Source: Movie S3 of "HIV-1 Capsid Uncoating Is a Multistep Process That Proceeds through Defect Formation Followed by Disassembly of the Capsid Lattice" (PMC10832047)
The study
The authors attach a small far-red dye (SiR-tetrazine) to some of the capsid protein (CA) of HIV-1 pseudoviruses, and follow single viral cores in living cells to learn where and how the capsid shell comes apart.

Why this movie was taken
It extends intensity measurements from fixed cells to living ones, following individual labelled capsids in relation to the nucleus. The cells are GHOST(3) human osteosarcoma cells stably expressing SNAP-Lamin B1, infected with VSV-G pseudotyped virus and kept in aphidicolin to block division. Green is most likely labelled capsid protein (CA*) and blue the nuclear envelope (SNAP-lamin); the colours are inferred. Single panel. Confocal imaging from 1 h after infection, about every 1-2 min, 5-7 planes 0.7 µm apart. The printed clock runs from 01:00 to 01:22, most likely hours:minutes after infection. No scale bar is visible. A red arrowhead is drawn in the first frame; its meaning is not stated.

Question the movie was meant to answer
Where do individual labelled capsids go relative to the nuclear envelope, and does their brightness change or stay the same?

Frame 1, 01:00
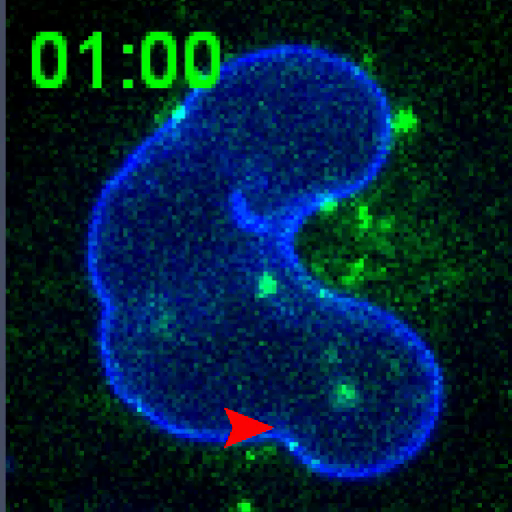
Single HIV-1 cores are being followed as they meet the nucleus of a living human cell. Each core is a cone of roughly 1,500 CA proteins around the viral RNA and enzymes, and a fraction of its CA carries dye, so a spot's brightness roughly reports how much labelled CA stays together. After VSV-G-driven fusion from endosomes, cores are known from other work to travel along microtubules, dock at nuclear pores through FG-nucleoporins, and pass inside, where CPSF6 helps carry them deeper. Aphidicolin blocks division, so the envelope should stay closed and pores should be the way in. An intact shell entering should keep its CA* signal; a shell coming apart should lose it, by steps or gradually.

At 1 h, lamin B1 outlines a continuous, deeply indented nucleus with an internal fold. CA* is already spread along the route: clustered in the cytoplasm of the indentation, probably including virions still in endosomes, and in several spots touching the lamina, one just ahead of the arrowhead. Two clear spots and fainter patches lie within the nuclear outline. These may be cores that have entered, but dye background or particles above or below the nucleus could look similar. One frame cannot separate docking from chance contact.

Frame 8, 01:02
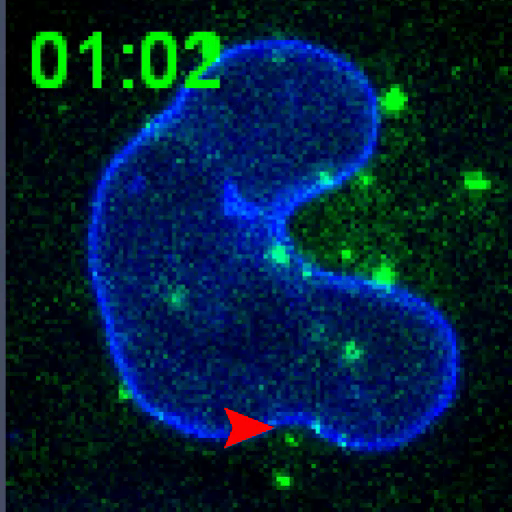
Some cores are now behaving as if tethered to the nuclear envelope, while others only touch it. The nucleus turns and reshapes slightly, and the two CA* spots on the lamina just ahead of the arrowhead shift with it, keeping their spacing and place on the membrane. Two spots lining the indentation do the same. Riding along with the envelope favours docking, probably at pores, over the chance contact left open at 1 h. None shows a clear CA* loss, so nothing yet suggests their shells are shedding labelled CA.

On the opposite flank, a bright spot on the lamina lies just outside it a minute later and is then gone, most simply a transient contact or drift out of focus. Cytoplasmic particles rearrange faster, and one reaches the indentation's lower lip, consistent with motor-driven or endosomal traffic.

The brighter spot within the nuclear outline seems to move back to the envelope beside the fold. The spot in the lower lobe also wanders, ending roughly 1.5 µm from its starting place relative to the docked pair (scale assumed from companion movies). Both moves are far for cores in chromatin, so these particles may lie above or below the nucleus.

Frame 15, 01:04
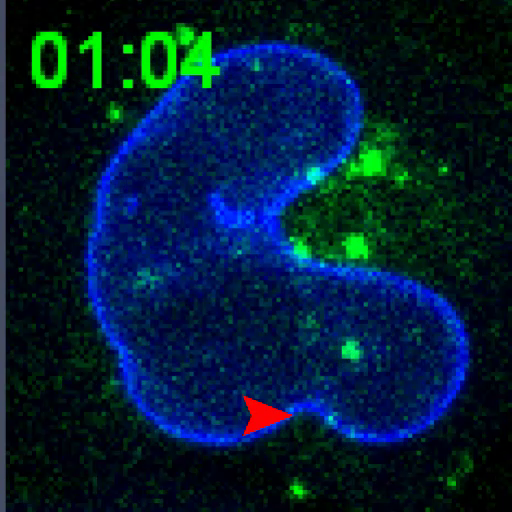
The cores now separate more clearly into anchored and mobile ones. As the nucleus shifts and its notch moves, the CA* spot just ahead of the arrowhead stays on the lamina, which further supports docking, probably at a pore. Its neighbour fades to a weak spot in its old place; drifting from focus could explain that as well as CA loss. The core on the indentation's upper lip also rides with the envelope, dimming and then recovering. Shed CA would not readily return, so this is probably a change of focus.

The spot beside the fold probably slid to the cytoplasmic face of the envelope, strengthening the earlier suspicion that it lay above or below the nucleus. The particle at the lower lip has come off, so that contact was brief. Another travels along the outside of the upper lobe into the indentation's mouth, mostly in the last minute, suggesting microtubule transport, perhaps inside an endosome.

The compact spot within the lower lobe keeps its signal but not its place, moving roughly 1 µm relative to the docked core within a minute and then partly back. It is also two to three times as bright as that core. It is more likely a mobile particle over or under the nucleus, perhaps holding several virions, than one core confined in chromatin.

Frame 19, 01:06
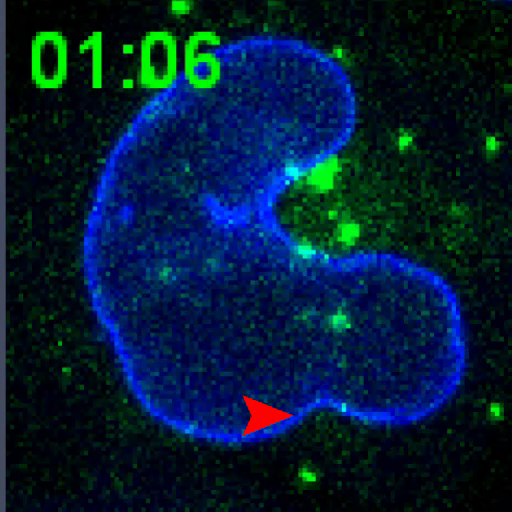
The lower lobe of the nucleus swings toward the indentation, and the core ahead of the arrowhead still sits on the lamina beside the notch, so its attachment survives another deformation. A free cytoplasmic particle beyond the notch shifts about as far in much the same direction. Moving with the envelope is therefore weaker evidence of docking than I implied earlier; staying on the lamina, at a steady distance from the notch, counts for more.

Around the indentation, the upper-lip core remains on the lamina and the CA* spot beside the fold now overlaps lamin B1, having lain on its cytoplasmic face. This could be closer docking or a tilt of the membrane, but not proof of entry. The large CA* cluster moves inward against the upper lip, probably carried along microtubules, perhaps as endosomal virions.

The particle within the lower lobe drifts toward the waist, by roughly 1.5 µm relative to the docked core, which again suits a mobile particle better than a core held in chromatin. It is dimmer than at 01:04 but as bright as in the first minutes, so this is fluctuation and not evidence of CA loss.

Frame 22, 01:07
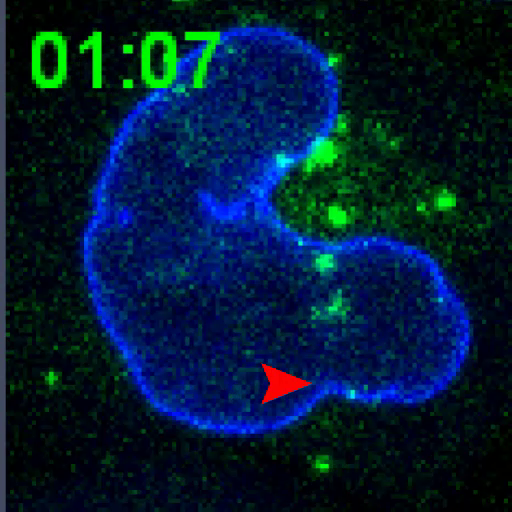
A core may have just crossed the envelope into the nucleus. The CA* spot that overlapped lamin B1 on the lower lip of the indentation is gone, leaving only a speck, and a spot of similar compactness now lies roughly 1 µm inside the lamina nearby, with no obvious CA* loss. If it is the same particle, a largely intact shell could have passed a pore. But it moved within about a minute, earlier it probably slid over or under the nucleus, and it is more than twice as bright as the core docked beside the notch, so it may hold several virions passing above or below again. Staying inside as the nucleus turns would favour entry.

The particle deeper in the lower lobe spreads toward its faint neighbour, but its total CA* is only slightly below that of the first minutes. That spreading points to movement or a focus change more than to clear CA loss.

The core beside the notch keeps its compact signal and place on the lamina despite further swinging of the lobe. The repositioned arrowhead suggests it marks this core. The upper-lip core also stays on the lamina.

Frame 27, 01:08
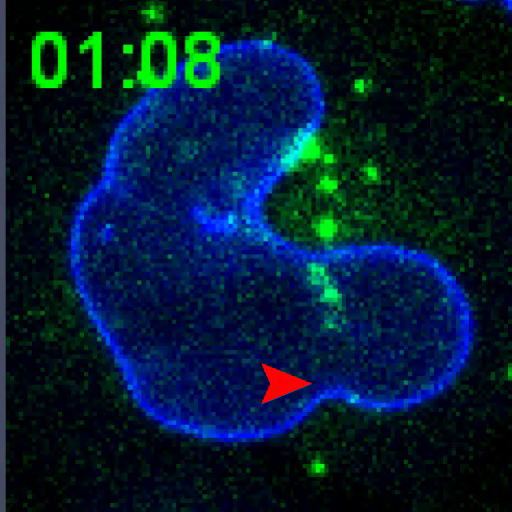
The possible nuclear entry now looks less secure. Within the lower lobe, the compact CA* spot and the diffuse patch are replaced by three particles in a row, running inward from the lower lip roughly in line with cytoplasmic particles in the indentation. That row points toward the notch on the opposite side, so a cytoplasm-filled groove across the nuclear waist, or a microtubule path over or under it, could hold them. Cores inside chromatin remain possible, but identities cannot be matched, so no brightness change there can be read as CA loss.

The upper lobe pulls back and its outer flank buckles, yet lamin B1 stays continuous, so nothing suggests rupture. The CA* cluster presses along the upper lip, and the core there can no longer be separated from it.

The core beside the notch stays on the lamina, at its usual distance from the notch. It is about a fifth dimmer than a minute ago but no dimmer than at 01:00, so this lies within its minute-to-minute fluctuation and is not evidence of CA loss.

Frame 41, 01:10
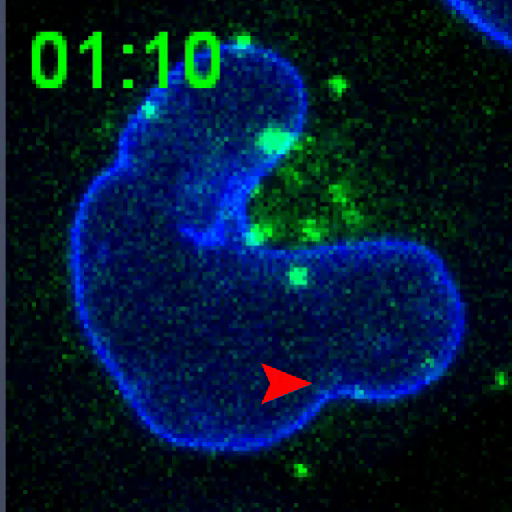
The CA* cluster at the upper lip of the indentation now gives a useful control for judging nuclear entry. In the last minute it goes from straddling the lamina to lying mostly within the nuclear outline, as one large compact body. A cluster that size, probably many virions or an endosome, should not fit through a pore. It more likely sits over or under a sloping envelope, a reading helped by the broadened lamin B1 band nearby. Single spots "inside" deserve the same caution.

In the lower lobe, the row of three breaks up within a minute, leaving a faint patch and then one bright spot just inside the lower lip, about three times as bright as the core beside the notch. That turnover is too fast for cores held in chromatin and weakens the fixed-groove idea; mobile particles above or below the nucleus fit better, though entry remains possible.

The core beside the notch stays on the lamina, and its CA* has returned to its earlier level, so the dip at 01:08 was not CA loss. It has kept its labelled CA for at least ten minutes on the envelope. New spots touch the upper lobe's outer envelope, perhaps arrivals or a focus shift.

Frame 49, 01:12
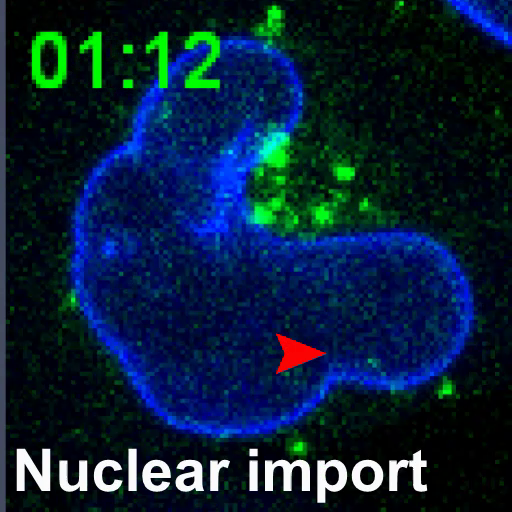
The core that had stayed on the lamina beside the notch now appears to have entered the nucleus. Lamin B1 moves toward the indentation, but the CA* spot moves further, ending almost 1 µm deeper inside the rim, and the authors' arrowhead follows it with the label "Nuclear import". Long residence on the envelope followed by a short inward step fits passage through a pore better than the earlier abrupt jumps did. It is one faint spot in one frame, and another faint spot still touches the lamina nearby, so this identity relies partly on the authors' tracking. It remains compact, but carries only a little over half the CA* it had at 01:10. Partial CA loss at the pore and a shift in focus during the step would look the same here; recovery would favour focus, while a lasting drop would suggest loss.

The bright spot below the lower lip has vanished, and the large CA* cluster again extends into the indentation. Both support the earlier reading that they lay over or under the nucleus. One of the upper lobe's new contacts has apparently left the envelope.

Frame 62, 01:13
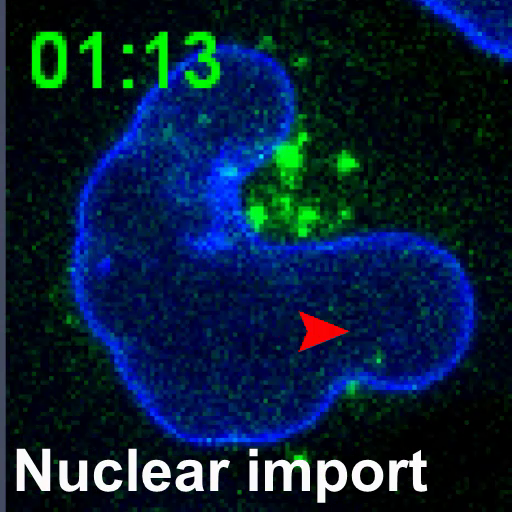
The core that appeared to enter the nucleus is still inside it a minute later, which strengthens the case for import. The CA* spot stays compact, lies slightly deeper from the lamina, and moves only a little while the nucleus around it reshapes. That restraint is what chromatin would impose on a core released from a pore, and it contrasts with the abrupt jumps of the earlier "inside" particles. Its CA* is back to the level it had on the lamina. Lost CA would not readily return, so its faintness at 01:12 was probably mostly focus, and there is no sign of the shell coming apart after entry.

One doubt remains: a CA* spot now sits on the cytoplasmic face of the notch. It is probably a new arrival, since a particle just outside this lobe has vanished, but it could be the originally docked core.

The large CA* cluster has pulled clear of the upper lip into the cytoplasm, confirming that it never entered. The crease on the upper lobe's outer flank smooths out, with lamin B1 still continuous.

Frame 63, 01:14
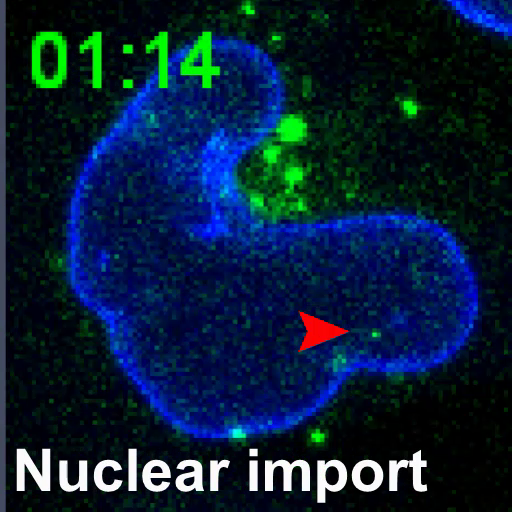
The imported core remains inside the nucleus for a third consecutive frame, and its CA* is still gathered in one compact spot. The lower lobe carries its rim toward the indentation, and the core moves the same way and slightly further, ending a little deeper from the lamina. That fits limited movement within chromatin, perhaps with CPSF6 helping it leave the pore, though neither is visible here. The spot looks smaller, but at this signal level one frame cannot show CA loss, and the shell has clearly not dispersed.

The core on the cytoplasmic face of the notch now overlaps lamin B1 as a fainter, more diffuse patch. It may be docking, or the membrane may have tilted over it. Elsewhere on the lower envelope, a bright CA* spot appears on the lamina, either a new contact or one coming into focus.

In the indentation, the large CA* cluster rounds up outside the upper lip while smaller particles rearrange, consistent with endosomal traffic. The outer flank dents, yet lamin B1 stays continuous.

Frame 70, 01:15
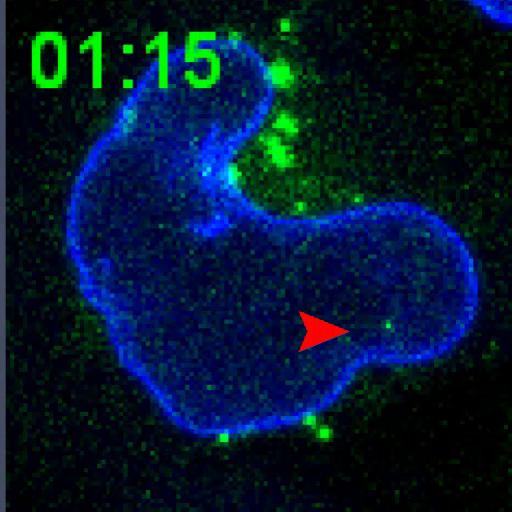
The imported core is now moving with the nuclear interior, the strongest sign so far that it is held inside. As the notch in the lower lobe shifts, the core's CA* spot moves almost the same distance in the same direction and keeps its depth from the nearby lamina. A core caught in chromatin should behave this way, although a particle pressed above or below the nucleus could also be dragged along. Its signal remains one compact point with no clear loss, so most labelled CA that entered probably remains together.

The patch overlapping the notch is gone, so it was probably a brief contact or has left focus, not stable docking. A spot now touches the envelope farther along, but its identity cannot be traced. The bright spot on the lower envelope now sits on the cytoplasmic face, so it has not entered.

In the indentation, the large CA* cluster probably travels out along the upper lobe, consistent with microtubule-based endosomal transport, while a different spot meets the lamina at its base.

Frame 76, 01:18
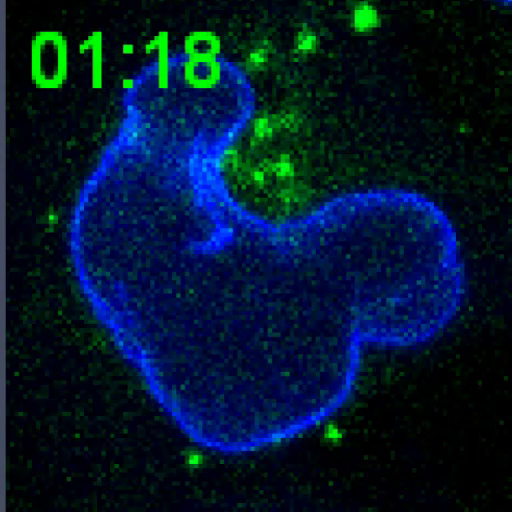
The imported core can no longer be followed with confidence, and this is the first real test of whether its shell keeps its CA. Its CA* spot is fainter but still in place at 01:16, then indistinct by 01:18. Stepwise CA loss would look like this, but the lower lobe is also pinching at the notch, and lamin B1 haze spreads across it, suggesting that sloping envelope has entered the focal plane and the core has left it. Bleaching could contribute. Reappearance would favour focus; the disappearance alone does not show uncoating.

Cytoplasmic particles show how few contacts lead to entry. The bright spots along the lower envelope now lie outside it, though a fainter one is on the lamina there at both 01:16 and 01:18 and could be a docked core. The bright CA* contact at the base of the indentation weakens to a patch on its cytoplasmic face. The large cluster apparently moves steadily away from the nucleus, as expected for microtubule transport, probably endosomal. The upper lobe also narrows at its outer crease, with lamin B1 still continuous.

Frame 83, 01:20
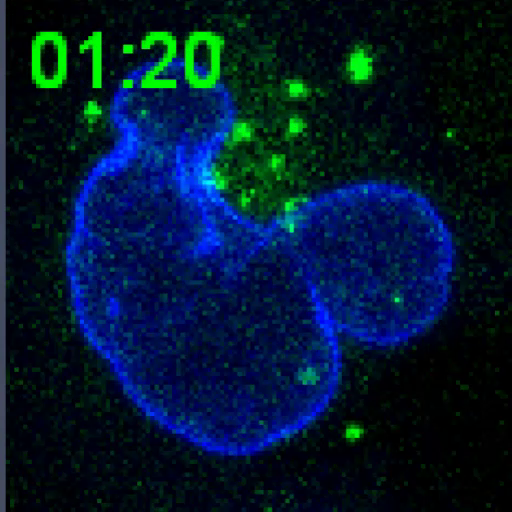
The imported core is probably back in view, favouring a focus change over shell breakup at 01:18. A compact CA* point appears inside the lower lobe at 01:19 and keeps roughly the same place at 01:20, at the earlier depth but roughly 1 µm farther along from the deepening notch. Shed CA would not gather back into one point, and its signal is within the range it had on the lamina, so most of its labelled CA probably remains together. A small partial loss cannot be excluded, and the gap leaves its identity uncertain. Lamin B1 haze with a small focus still lies over it at 01:19 and clears by 01:20, so sloping envelope passes close to it.

The nucleus is meanwhile folding at its waist. The notch deepens and a lamin B1 line extends toward the indentation, probably the envelope pinching or tilting between the lobes, with no sign of rupture.

A diffuse CA* patch with some lamin B1 signal appears within the main body at 01:20, after a contact on the lower lamina at 01:19. The large jump suggests a different particle over or under the nucleus more than entry. The CA* spot at the upper outer crease touches the lamina, then separates. The large cluster has turned back toward the nucleus, correcting my "steadily away"; reversal fits bidirectional microtubule transport.

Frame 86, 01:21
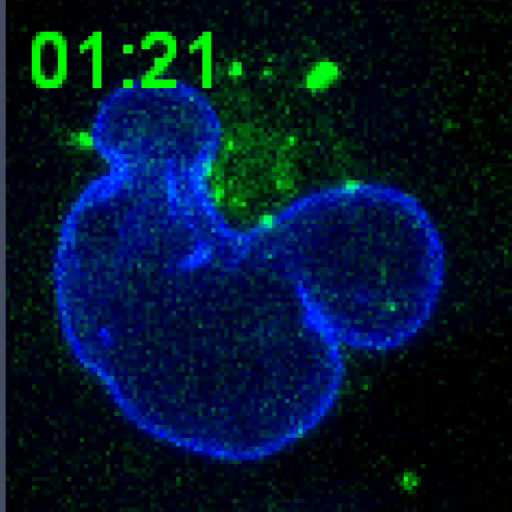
The imported core probably remains inside the lower lobe with its labelled CA still together. Its CA* point stays at a similar depth as the lobe shifts toward the main body, as expected for a core confined in chromatin. Its peak is slightly weaker, but its total CA* has not dropped since 01:20, so there is no sign of uncoating in this minute. Several unrelated particles in the indentation weaken or vanish at the same time, which shows how much a focus shift alone can change these signals.

The diffuse patch in the main body is gone, which supports a particle passing over or under the nucleus. A faint compact spot lies on the lower lamina; it may be a docked core or a remnant of the same particle. The lamin B1 line across the waist also shortens, so it was more likely tilted envelope than progressive pinching.

At the base of the indentation, CA* tightens into one bright spot on the lamina, and another touches the lower lobe's upper envelope. Both could be docking, but duration must decide. The large cluster elongates as it continues toward the upper lobe, consistent with motor-driven traffic.

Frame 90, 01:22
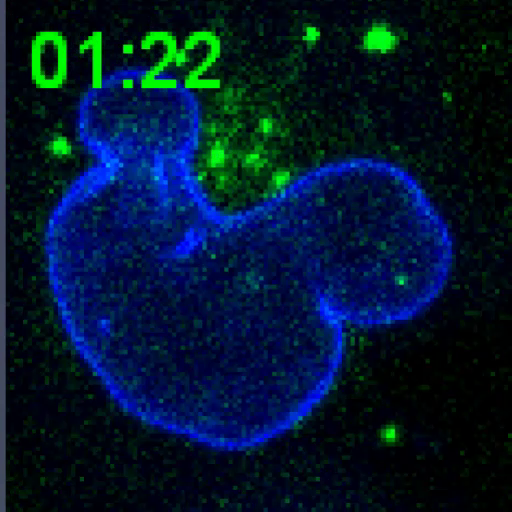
The imported core probably still holds nearly all its labelled CA together inside the lower lobe, about ten minutes after it appeared to enter. Its CA* point moves with the lobe in nearly the same direction and distance, as expected for a core held in chromatin. Its signal is somewhat brighter than at 01:21 and no weaker than it was on the lamina, so no net CA loss is detectable. A small partial loss within the fluctuation, and a mistaken identity across the 01:18 gap, remain possible.

Neither new contact proves to be stable docking. The spot on the lower lobe's upper envelope is gone, and the one at the indentation's base has either left or slid along to the cytoplasmic face. The particle at the outer crease pulls away too. The large cluster rounds up and moves away from both lobes, correcting my expectation that it was heading for the upper one; another reversal suits bidirectional microtubule transport. The lamin B1 line at the notch shortens further while the waist keeps the width it had at 01:21, so the lobes are not pinching apart.

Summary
HIV-1 cores carry the viral genome through the cytoplasm to nuclear pores, where, from other work, the capsid itself engages FG-nucleoporins [PMC10881392] and later CPSF6. Here most CA* particles stay in the cytoplasm. They crowd the nuclear indentation, rearrange within minutes and mostly touch the lamina briefly; a large cluster, probably endosomal virions, presses on the envelope around 01:07-01:12, then leaves. One core behaves differently. It stays on the lamina at a nearly fixed distance from the lower-lobe notch from 01:00 to 01:10, while the nucleus deforms, then lies just inside at 01:12, where the authors label nuclear import. It remains compact and moves with the nuclear interior to 01:15, becomes indistinct by 01:18, and is probably the point seen again from 01:19 to 01:22. Its shifts relative to the notch are mostly well under 1 µm per minute, against roughly 1-2 µm for the brighter early particle in the lower lobe (scale assumed from companion movies). Pore passage and confinement in chromatin would explain this, though neither pores nor chromatin are visible. Lamin B1 stays continuous throughout, so envelope rupture is an unlikely entry route.

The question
The movie answers for one core. Most labelled particles remain outside or contact the envelope transiently; one stays on the lamina for at least ten minutes, its arrival unseen, and enters by 01:12. Several other "inside" spots are two to four times as bright and jump about, so they probably lay over or under the nucleus. The imported core's CA* fluctuates from minute to minute, dips at 01:12 and is lost from view at 01:18, but each time returns. Leaving out those two frames, its mean inside the nucleus equals its mean on the lamina within a few per cent, with about 15% scatter between frames. Brightness is therefore unchanged within that precision: a large CA loss at the pore or in the next ten minutes is excluded if the tracking is right, a small one is not. Direct capsid labelling elsewhere also found nuclear complexes with CA consistent with a complete capsid [PMC9600849], whereas an antibody-based study reported substantial loss on entry [PMC5578721]. The short record cannot show when this shell finally comes apart; in a companion movie another nuclear core keeps CA* for hours, then loses it for good. One core cannot establish the general rule.

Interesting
1. The import site lies beside a notch that keeps deforming. Curvature or stretch might widen pores or favour docking, but one event could be chance; low confidence. Map many import sites against curvature with labelled pores, and alter nuclear tension with actomyosin or LINC-complex inhibitors.

2. The upper lobe narrows into a neck, by roughly a third between 01:07 and 01:21, while lamin B1 stays continuous. The reshaping is clear, although tilt may exaggerate the neck; cytoskeletal force, migration or aphidicolin stress could cause it. A nucleus in a companion movie also folds and smooths out again, so such reshaping is not unique to this cell. Compare uninfected and drug-free cells in full 3D, with actin and microtubules labelled and a nuclear-leakage reporter.

3. CA* particles concentrate in the indentation, and the large cluster reverses direction. The indentation may hold the centrosome, with dynein and kinesin moving endosomes both ways. I am fairly sure of the clustering, less of the cause. Label centrosome, microtubules and endosomes, add a fusion reporter to separate free cores from trapped virions, and test nocodazole or dynein inhibition.

